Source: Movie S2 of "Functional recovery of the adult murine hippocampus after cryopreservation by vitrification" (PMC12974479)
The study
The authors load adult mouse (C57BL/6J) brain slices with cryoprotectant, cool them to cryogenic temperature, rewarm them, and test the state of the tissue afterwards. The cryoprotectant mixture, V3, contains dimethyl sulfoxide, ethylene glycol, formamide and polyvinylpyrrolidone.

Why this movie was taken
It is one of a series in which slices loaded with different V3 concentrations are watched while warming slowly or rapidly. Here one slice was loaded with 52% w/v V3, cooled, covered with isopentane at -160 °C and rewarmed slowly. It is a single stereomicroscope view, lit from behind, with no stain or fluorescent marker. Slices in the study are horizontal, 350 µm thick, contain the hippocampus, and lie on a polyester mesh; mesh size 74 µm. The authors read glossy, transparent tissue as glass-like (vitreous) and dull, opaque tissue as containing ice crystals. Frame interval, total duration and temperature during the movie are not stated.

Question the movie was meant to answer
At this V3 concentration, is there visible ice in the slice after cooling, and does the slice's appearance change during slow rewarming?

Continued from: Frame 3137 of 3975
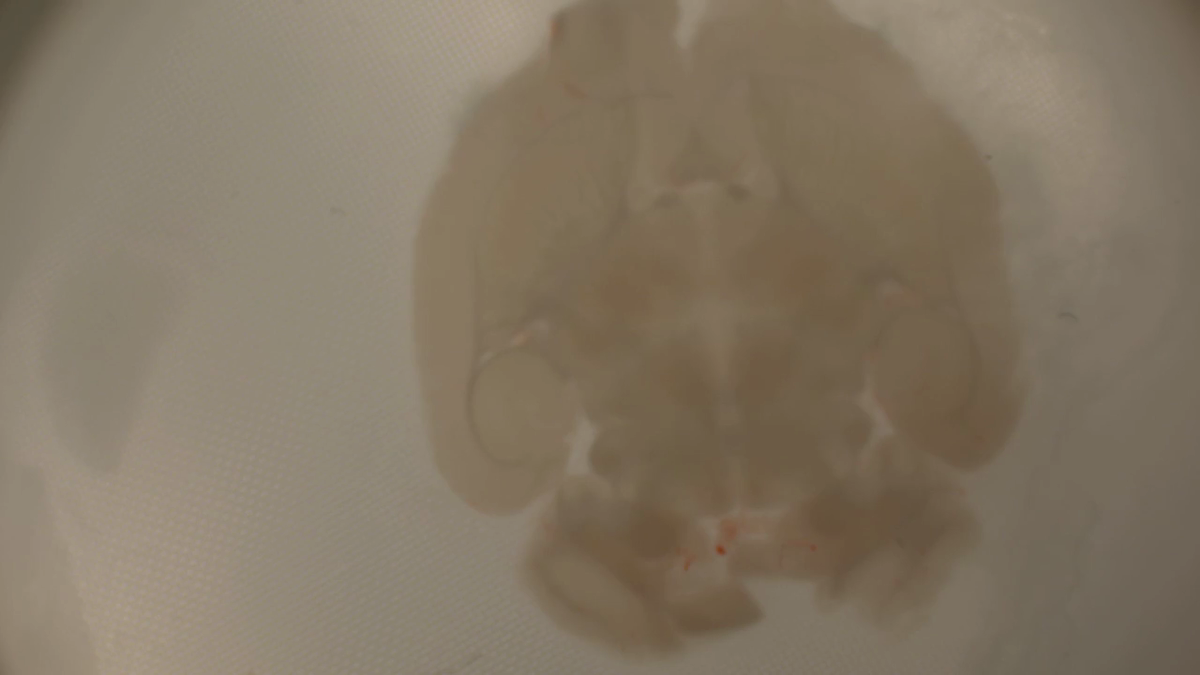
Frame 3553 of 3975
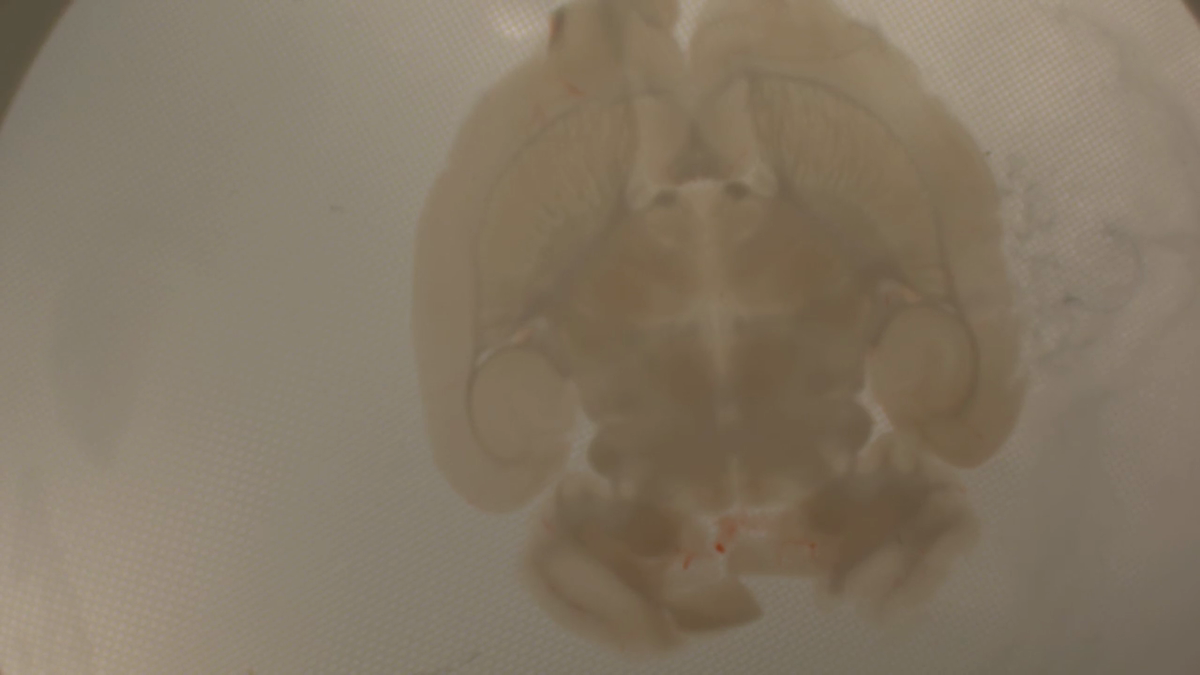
The slice probably finishes melting here: its tissue stops lightening and takes on near-normal grey and white matter contrast. Transmission through cortex, hippocampus and striatum on the first side rises until about frame 3350, reaching roughly 89, 85 and 88% of the field's light, and then stays level. A plateau like this is expected once little scattering ice is left.

Fine dark fascicles emerge across both striata, probably myelinated axon bundles of the internal capsule crossing paler grey matter, and the external capsule and the line around the second hippocampus strengthen until the hemispheres match. The second-side capsule turns from neutral to dark in this interval, so that hemisphere completes the contrast change after the first. Coarse ice throughout the neuropil should blur such thin bundles.

The bare mesh beside the second hemisphere sharpens as that hemisphere's anatomy appears, so a clearing layer above or around the slice explains part of the change there. On the first side the mesh does not sharpen, yet the striatum still lightened, which points to the tissue itself. Mottled patches beside the second cortex resolve, perhaps residual V3, frost or ice on the mesh; they do not visibly invade the tissue. The outline holds, without visible swelling or cracking.

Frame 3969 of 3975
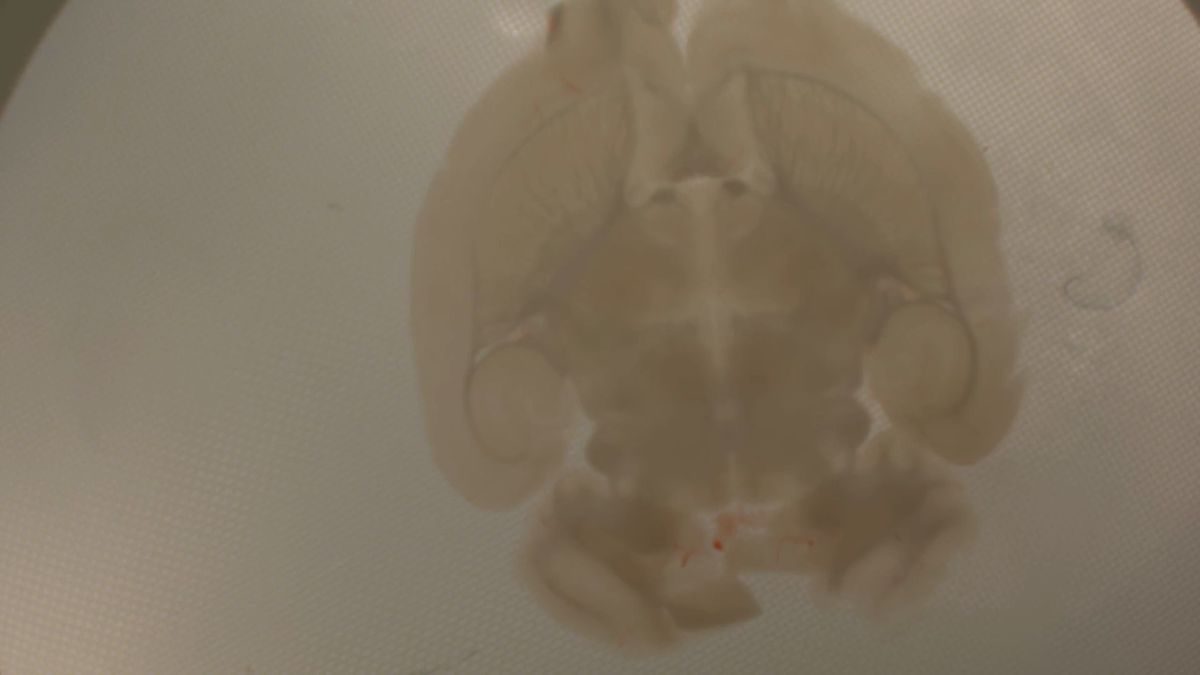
The slice itself holds steady while material outside it clears, so the change here is around the tissue and not in its cells. Cortex, striatum and thalamus on the first side pass the same share of light throughout, to within about one per cent. The mottled patches beside the second cortex shrink and fade, mostly in the first half of the interval, leaving open mesh and a sharply outlined curled fibre; the diffuse shadow on the other side also fades. This fits residual V3, frost or ice softening, melting or dispersing as the sample warms, though the movie cannot say which.

The striatal bundles, external capsule and hippocampal borders keep normal dark-myelin contrast; only the second side gains a little more, as its overlying patches clear. If the patches were melting ice, the tissue shows no matching change, so its own ice had probably melted already. The small shift is shared across the slice, without visible swelling, shrinkage or cracking.

The mesh stays hidden beneath this slice, whereas it shows through hippocampus and cortex in the study's 65% slice. Softer optics here could explain the difference, so a trace of fine ice is not excluded. Intact anatomy does not show living cells.

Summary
Adult brain tissue avoids ice only if V3 replaces or binds enough water for the remainder to become glass on cooling. With too little, ice grows between cells, dehydrating them and tearing membranes, either on cooling or when glass regains mobility on slow warming. No time or temperature scale is given, so I use frames.

At frame 1 the slice was dull, with pale flecks in one hemisphere that were probably uncrystallised pockets, and a dark, normal-looking hippocampal line in the other. From about 340 the flecks faded and the tissue darkened. By about 1060-1250, cortex had fallen from 83 to 61% of the light passed by the bare field and white matter looked paler than grey. Transmission then recovered slowly, with the tracts turning from pale to dark between about 2050 and 3300, and fastest at about 2900-3130. It levelled off near 89% by 3350. Striatal axon bundles persisted to 3969.

Grey matter therefore probably held some ice at the start, froze further during warming, and then melted. I saw no swelling, cracking or sweeping front.

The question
Yes to both, by inference from opacity. The dull, mottled tissue at frame 1 indicates partial ice after cooling under the authors' criterion. The appearance then changes twice: darkening (about 340-1100) fits crystallisation of the remaining glass, and lightening (about 1275-3350) fits melting. Lighting does not explain this, because the field beside the first hemisphere brightens slightly during darkening and is steady for most of the recovery. Blur does not either: darkening began while the mesh was sharp, and blur should not turn a pale tract dark.

The same study's other slices support this. A 53% slice, reported as partly crystallised on cooling and completely on rewarming, shows the same flecks, darkening, pale capsule and later dark capsule. A 45% slice, reported as fully crystallised on cooling, starts with the pale capsule and has no darkening phase. A 65% slice, reported as showing no rewarming ice, stays constant within about 1%. No crystals are resolved, and the second side is partly shaded by changing material above it.

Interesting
1. White matter is paler than grey at maximum opacity, then darker after melting. Water-rich grey matter probably forms more scattering ice than myelinated tracts. I am confident of the reversal, moderately of its cause. Cryo-Raman mapping or X-ray diffraction of both tissues during warming, with an uncooled V3-loaded slice as optical control, would test it.

2. The hemispheres begin differently, flecked on one side and with a dark hippocampal line on the other, and the second side regains dark tracts later. Uneven V3 uptake, thickness or cooling rate could leave one side more glassy. My confidence is moderate for the start, low for the later lag, since the second lobe's darkness largely follows the light on its side. Flipping slices and mapping local V3 concentration would separate these.

3. The probable residual blood remains in compact spots and streaks to 3969, despite the inferred freezing and melting. Red cells may have survived, or haemoglobin may simply be trapped by cold, viscous solution. My confidence is low. Measuring free haemoglobin and imaging red-cell and capillary membranes after V3 removal would distinguish them.

